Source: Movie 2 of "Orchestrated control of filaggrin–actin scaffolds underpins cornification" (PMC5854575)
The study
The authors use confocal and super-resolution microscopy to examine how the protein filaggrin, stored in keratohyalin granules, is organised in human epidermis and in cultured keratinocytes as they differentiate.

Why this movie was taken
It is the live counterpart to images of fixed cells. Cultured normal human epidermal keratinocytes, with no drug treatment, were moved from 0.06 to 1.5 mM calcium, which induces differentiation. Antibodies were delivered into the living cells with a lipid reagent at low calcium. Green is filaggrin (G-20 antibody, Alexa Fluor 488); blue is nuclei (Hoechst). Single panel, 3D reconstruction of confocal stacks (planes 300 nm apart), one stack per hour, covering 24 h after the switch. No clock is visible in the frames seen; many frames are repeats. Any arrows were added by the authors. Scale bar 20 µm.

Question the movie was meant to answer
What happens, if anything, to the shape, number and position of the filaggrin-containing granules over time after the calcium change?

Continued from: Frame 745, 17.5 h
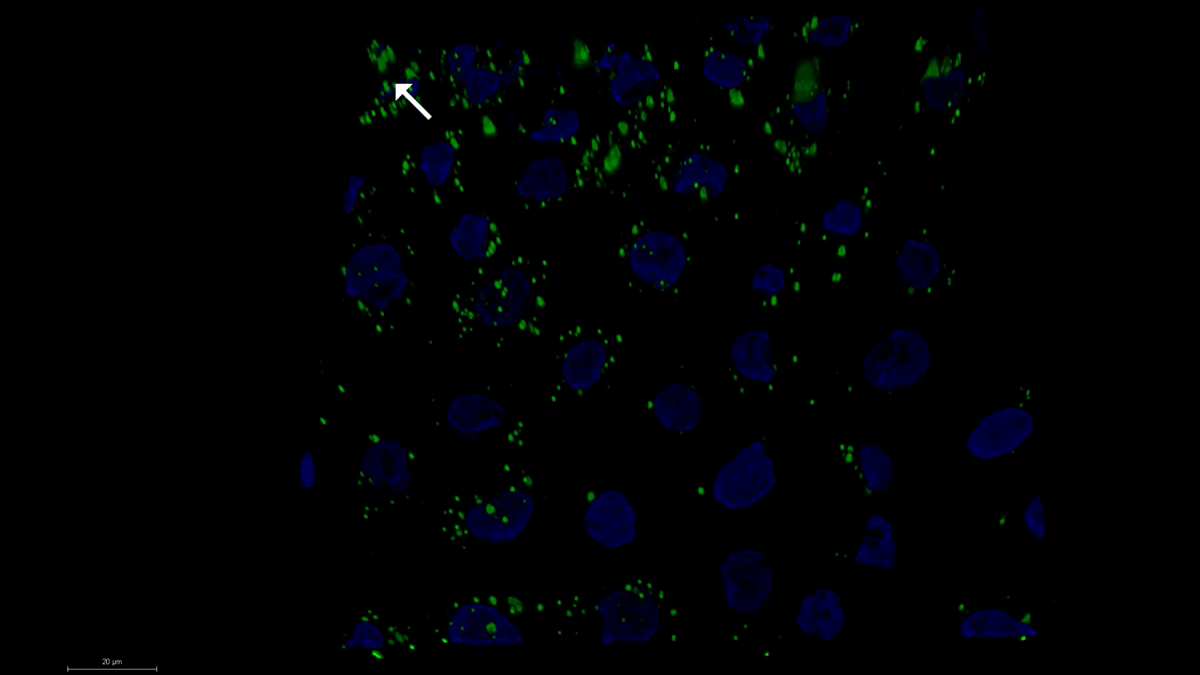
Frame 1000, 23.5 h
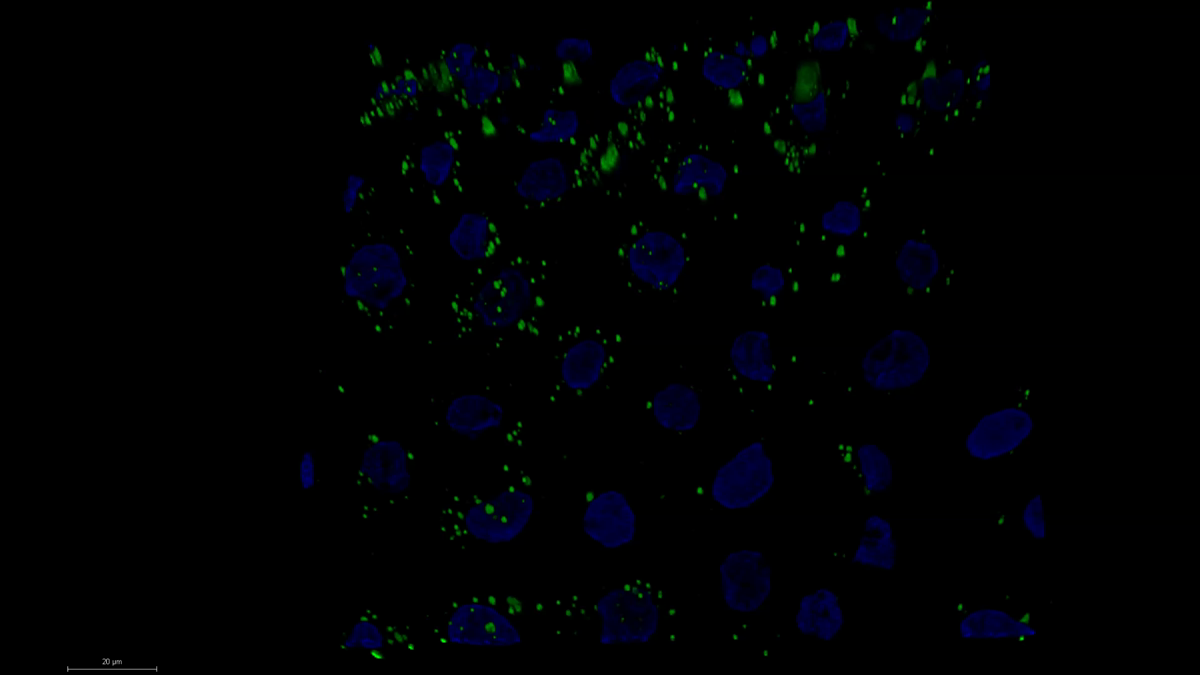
The interior keratinocytes reach the end of the day with their filaggrin bodies still in place: the row beside the flattened nucleus, the pattern over the heavily loaded cell and the 6 µm mass all persist, with no visible fusion. Sparse cells remain sparse. Calcium has thus produced no culture-wide rise in labelled granules, although antibody loaded beforehand may miss filaggrin made later.

Change is again confined to one edge. In the arrowed corner cell, coarse clumps diminish from 19.5 h while more of the nucleus reappears among a tight row of bodies, which further weakens the case for nuclear breakdown. A diffuse mass beside its neighbour is evident by 23.5 h. Another body acquires a nucleus beside it, faint at 20.5 h and distinct at 23.5 h, and a broken-looking nucleus becomes a smooth oval.

Nuclei and filaggrin emerging together suggest more of the cell layer entering the captured volume, though local regrouping or coalescence cannot be excluded. The small nuclear profiles there are probably caps of nuclei; fragments of a dying cell are less likely.

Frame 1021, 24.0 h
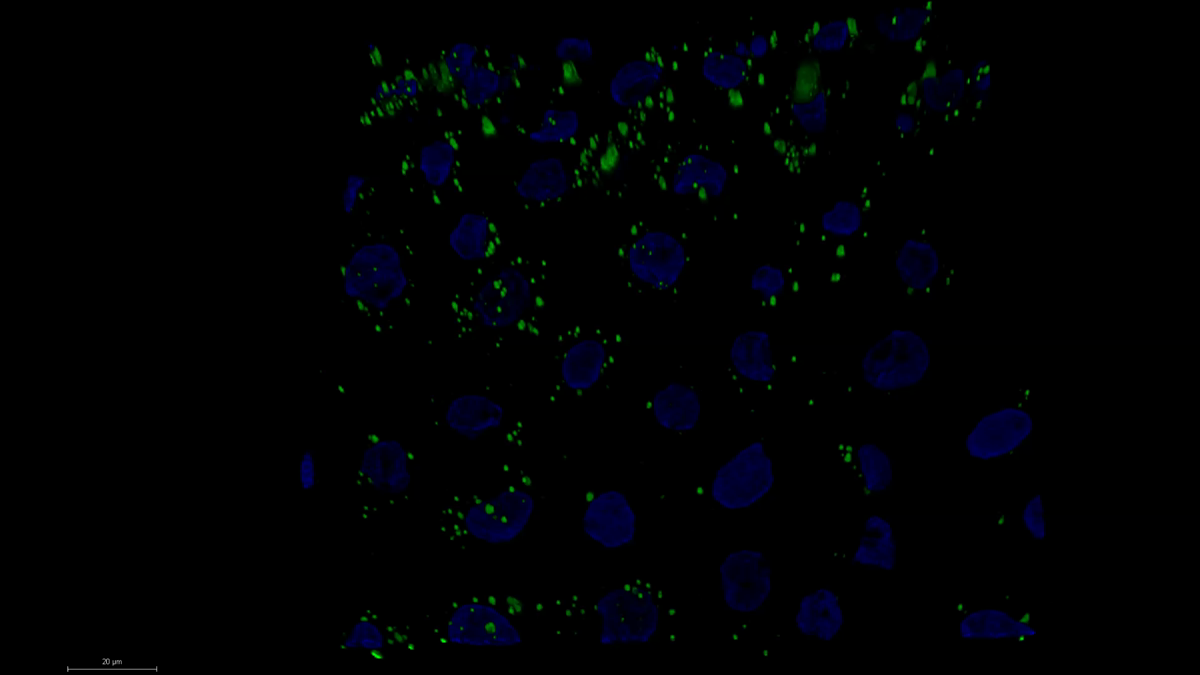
The keratinocytes show no resolvable change over the last half hour. Every filaggrin body, diffuse mass and nuclear outline matches, including the 6 µm mass and the row against the flattened nucleus. Because stacks were taken hourly, this is probably the same stack held on screen, so it adds no evidence of stability.

The film therefore ends with most surviving interior filaggrin bodies close to their nuclei and cells still unequal in load. Interior bodies are about a third fewer than at 0 h, and no fusion was seen. The large diffuse masses remain the best candidates for coalescing or dispersing filaggrin, but their formation was never followed step by step.

Nuclei are still present beside loaded cells, so cornification is not complete. They are not unaltered, however: interior nuclei occupy a little over 60% of their outline area at 3 h, having shrunk between about 3 and 9 h and then stayed still. An early step of differentiation and an injury response would both fit, and nothing here reports whether the cells are still alive. Later synthesis could still have escaped antibody loaded before the calcium switch.

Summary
Calcium drives keratinocytes toward differentiation, and in skin profilaggrin accumulates in keratohyalin granules before being processed to keratin-bundling filaggrin. Here, filaggrin bodies already sit around many nuclei at 0 h, very unevenly between cells. The clearest interior change is nuclear: between about 3 and 9 h nearly all interior nuclei shrink, by about a third of their outline area, in steps and at different times in neighbouring cells, and many become flattened or notched. They then barely change or move for 15 h. Most interior bodies keep their arrangement, probably held by keratin, although some may be antibody trapped in stalled endosomes or lysosomes. Interior bodies become about a fifth fewer by 5 h and a third fewer by 24 h. One loose perinuclear group tightens between 0 and 7.9 h, without visible fusion. From 8.9 h, loaded cells and nuclei appear together along one edge, probably entering the captured volume. Large diffuse masses appear there by 14.1 h, and a 6 µm mass by 15.1 h persists to the end; their formation was never followed. Nuclei remain at 24 h, so cornification is not complete.

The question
The movie answers partly. Position: most surviving interior bodies stay beside the same nuclei, as comparing 4.9, 7.9, 14.1 and 24.0 h shows. Number: interior bodies decline, while the edge gain between 7.9 and 14.1 h comes with new nuclei, so it is weak evidence for granule formation. Bleaching, depth and real loss cannot be fully separated, but the bodies that persist dim only slightly during the early decline. Shape: most bodies remain discrete, but a few large, diffuse masses appear (14.1 and 24.0 h). The authors read these as aggregates, one releasing filaggrin; no fusion, break-up or release is followed directly. Hourly stacks, altered depth sampling, antibody loaded before the switch and the lack of a low-calcium control prevent a firm conclusion about calcium's effect.

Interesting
First, nuclei shrink in loaded and sparse cells alike while nearby bodies stay put, and three brighten by 30–65% with Hoechst as they begin. Differentiating rat keratinocytes show an abrupt, actomyosin-dependent nuclear shrinkage, but only in a minority of cells [PMC8184862]. Shrinkage of nearly every nucleus, followed by stillness, also fits injury from dye, light or delivery reagent. Nuclei also shrink in the authors' film of the 1.5 to 5 mM switch, so it is not specific to this calcium step. Confidence in the shrinkage is moderate, because clipped depth could contribute; its cause is open. A viability dye, an unswitched control, a lamin marker and a myosin inhibitor would test this.

Second, neighbours differ greatly in filaggrin load, and interior cells keep that difference for 24 h. Cells may have committed to differentiation before the switch, or antibody uptake may vary. A tagged filaggrin reporter, keratin 10 staining and a labelled control antibody would separate these.

Third, the diffuse masses, including one abutting a nucleus whose outline barely changes from 7.9 to 14.1 h, could be merged granules, released filaggrin or antibody aggregates. Confidence in merging is low. Minute-scale imaging of tagged filaggrin, photobleaching and correlative electron microscopy would distinguish them.

